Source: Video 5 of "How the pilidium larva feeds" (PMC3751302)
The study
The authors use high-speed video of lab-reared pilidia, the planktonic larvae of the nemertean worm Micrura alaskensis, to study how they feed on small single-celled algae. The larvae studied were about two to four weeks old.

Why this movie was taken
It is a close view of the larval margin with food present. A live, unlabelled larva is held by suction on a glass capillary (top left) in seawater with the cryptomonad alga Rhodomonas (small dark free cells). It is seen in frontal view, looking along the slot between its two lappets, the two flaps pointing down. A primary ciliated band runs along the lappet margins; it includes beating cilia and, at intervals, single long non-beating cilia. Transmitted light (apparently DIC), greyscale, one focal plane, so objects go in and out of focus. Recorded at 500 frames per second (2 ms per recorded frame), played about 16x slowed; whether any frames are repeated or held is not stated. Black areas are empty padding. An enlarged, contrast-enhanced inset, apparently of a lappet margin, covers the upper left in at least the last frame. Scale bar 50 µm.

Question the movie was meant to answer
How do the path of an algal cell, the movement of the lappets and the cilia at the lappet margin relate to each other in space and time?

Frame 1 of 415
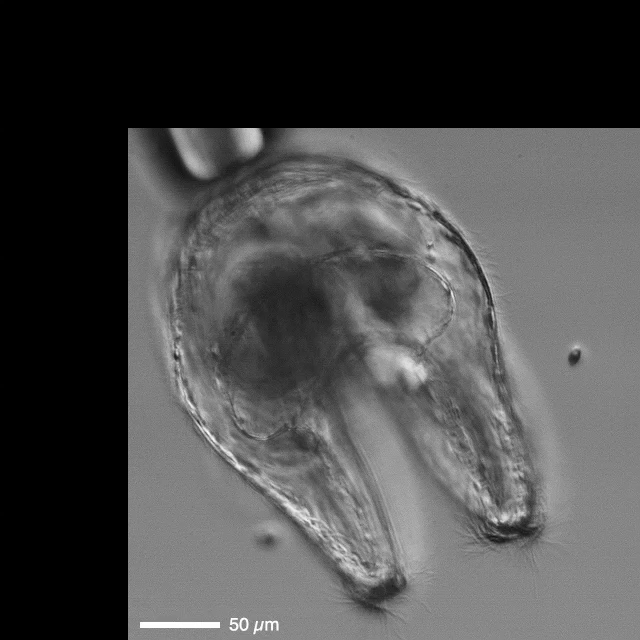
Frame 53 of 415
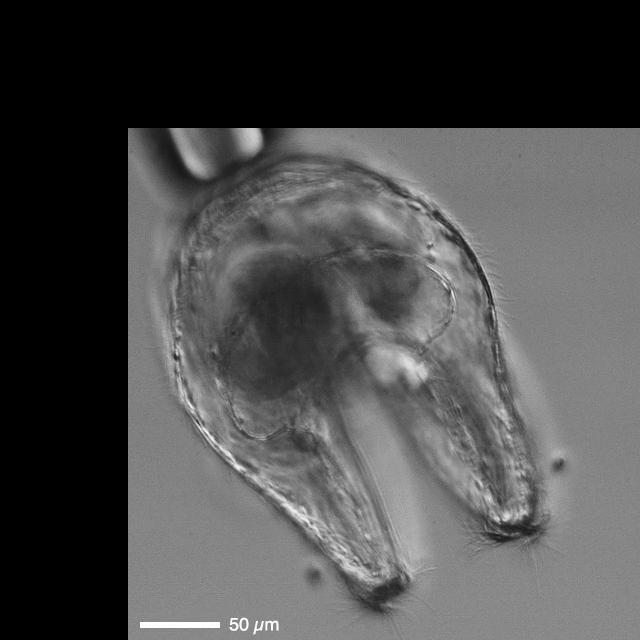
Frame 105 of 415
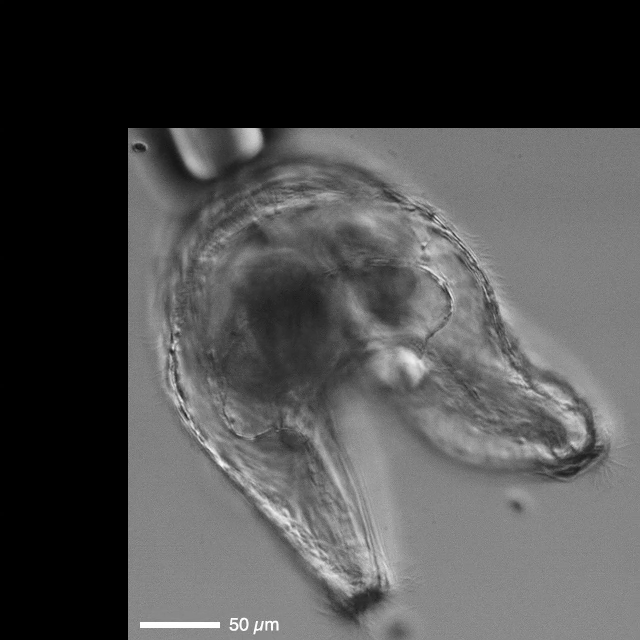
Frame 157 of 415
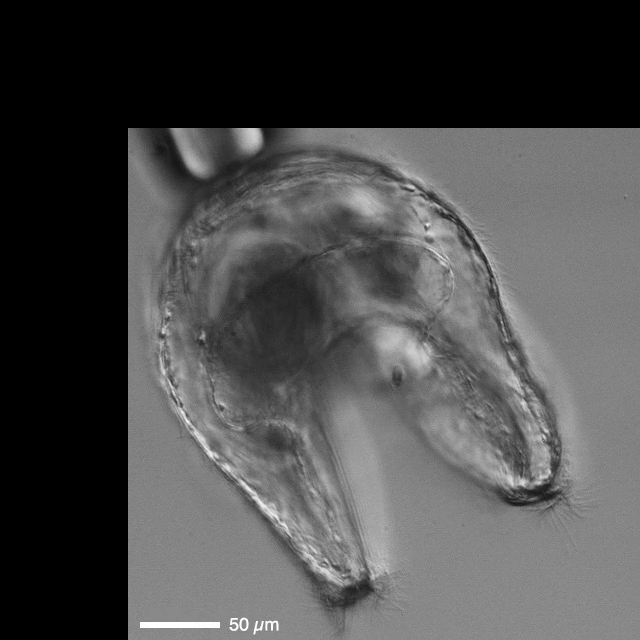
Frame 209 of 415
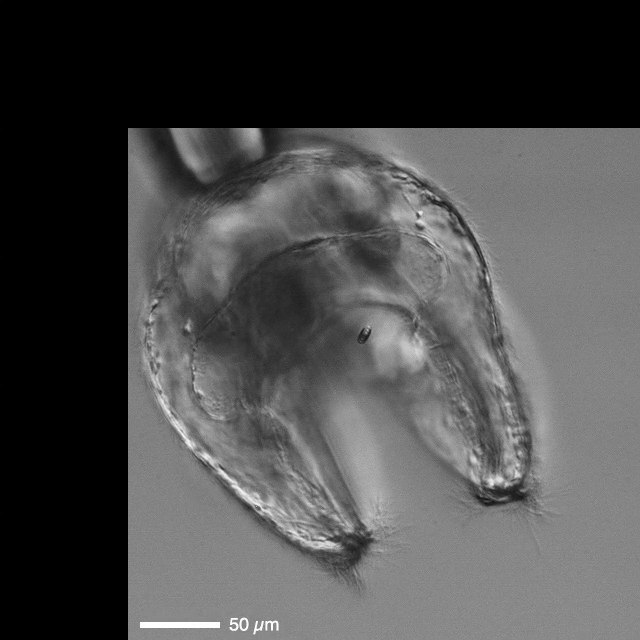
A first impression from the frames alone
Lappet folding and the alga's inward turn are locked within a few milliseconds. The lappet bends first, and within about 2-4 ms the nearly stationary alga reverses toward the slot, reaching about 3 mm/s while the tip sweeps outward. At this small scale water should follow wall motion almost at once, so the lock supports a suction or displacement flow made by a single-lappet muscle action. The larva appears to react to one cell rather than filter continuously.

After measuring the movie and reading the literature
Larva's opening flap starts the prey's turn
In three filmed captures, algae near a ribbon-worm larva changed course within about 2 to 4 thousandths of a second of a flap starting to open, first following the moving flap and reaching top speed only later, a suction-like capture the source paper already describes.

A pilidium catches algae by flicking open a lappet. The first reader saw the alga turn almost as soon as the lappet bends and read this as suction made by muscle. No test of cause can be run on these files: there is no flow measurement, and neither cilia nor muscles were blocked. What follows is timing.

The timing is real. The lappet is still until frame 92, moves slightly by 93 and strongly by 94. The alga moves outward from 92 to 93, inward from 93 to 94, and then reaches 3.0 mm/s. The replay agrees but is the same event. With both Video 8 excerpts, the wall moves first and the cell's velocity changes within one or two frames in 3 of 3 captures and 4 of 4 cells. Videos 4, 6 and 7 could not be timed.

That first change follows the moving tip. Sustained travel into the slot began at once in only 1 of 4 cells; in Video 8 it came roughly 10-25 ms later, and one cell's drift towards the slot side briefly stopped at onset. A bystander alga beside the other lappet ended up moving away from the slot. So opening does not simply draw in everything nearby. Nor is the action strictly confined to one lappet: the other swings at up to 0.9 mm/s.

Cell speed peaks after tip speed in 4 of 4 cells, by about 8 to 48 ms. In 1 of 3 captures (two cells) the tip was nearly still, about 0.14 mm/s, when the cells peaked at 1.7 and 2.9 mm/s. In the other two the tip was still moving, and in one of these cell and tip slowed together, as displacement alone might give. Here the alga also kept moving at 1.3-1.8 mm/s late in the flick beside a slow tip. A ciliary stream redirected by the folded lappet could explain this; so could lappet parts outside the focal plane. I cannot separate them.

The finding is already in the source paper, the nearest work I opened. Figure 4D,E analyses this recording, with time zero at first lappet movement, the hooked path, the pause and 2.9 mm/s. The text attributes capture to muscular flexion, suction and stream redirection after prey detection. Phoronid larvae also use muscular suction. What remains is a numerical lag and the later peak of cell speed, a modest addition.

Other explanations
Displacement flow alone explains the whole path (about 40%). For: onset order in 3 of 3 captures; unseen parts of the lappet may still move; the cell may speed up by entering a narrower region; Video 8 excerpt 1 decays with the tip. Against: cells at 1.3-2.9 mm/s beside a slow tip in this movie's late phase and in Video 8 excerpt 2.

Ciliary change starts the turn (about 5%). Against: no turn towards the slot before the wall in 3 of 3 captures. A ciliary switch inside the same 2 ms cannot be excluded.

Alga swims or fires an ejectisome (about 2%). Against: smooth acceleration over about 20 ms, and two cells respond in the same frames in Video 8. The paper describes abrupt jumps mostly near the stomach.

Tracking or replay artefact (below 2%). The recompressed replay gives the same timing. Duplicate frames in Video 8 (107-120, 247-260) lie away from the flicks.

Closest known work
Nearest: PMC3751302 (opened, the source). Same event, speed, suction and muscle explanation, and response to a prey cell. Left over: the 1-2 frame lag as a number, and the later peak of the cell after the tip.

PMC3658900 (opened by search words): phoronid larvae create suction with preoral-lobe muscles to capture particles. Same principle, other phylum and organ. It cites Strathmann and Bone 1997, not opened.

PMC4017827 (opened by search words): pilidium growth; nothing on capture flow in the passages returned.

PMC7240303 (abstract opening only): suction feeding in fish larvae, distantly related.

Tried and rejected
Measurements against a simple suction lock: in Video 8 the first velocity change follows the tip, partly away from the slot, and slot-ward travel comes later. In excerpt 1 the cell's drift towards the slot side actually stops at wall onset (-0.24 to +0.03 mm/s) before resuming. In excerpt 2 the farther cell's vertical velocity changes sign at 197, before the tip jump, though away from the slot. In both excerpts the tip creeps at about 0.04-0.1 mm/s just before the jump. The bystander ends up moving away from the slot.

Methods dropped: a first centroid track lost the cell; one registration call failed; fixed-reference alignment was valid only at onset; the 2D gap inflow estimate, peak 1.6 mm/s against the alga's 3, ignores open sides; a template track drifted off the cell. Whether the pre-flick pause is only slack water was left open: the main cell, the bystander (clipped by the picture edge) and the Video 8 cells all slow to differing degrees before the flick.

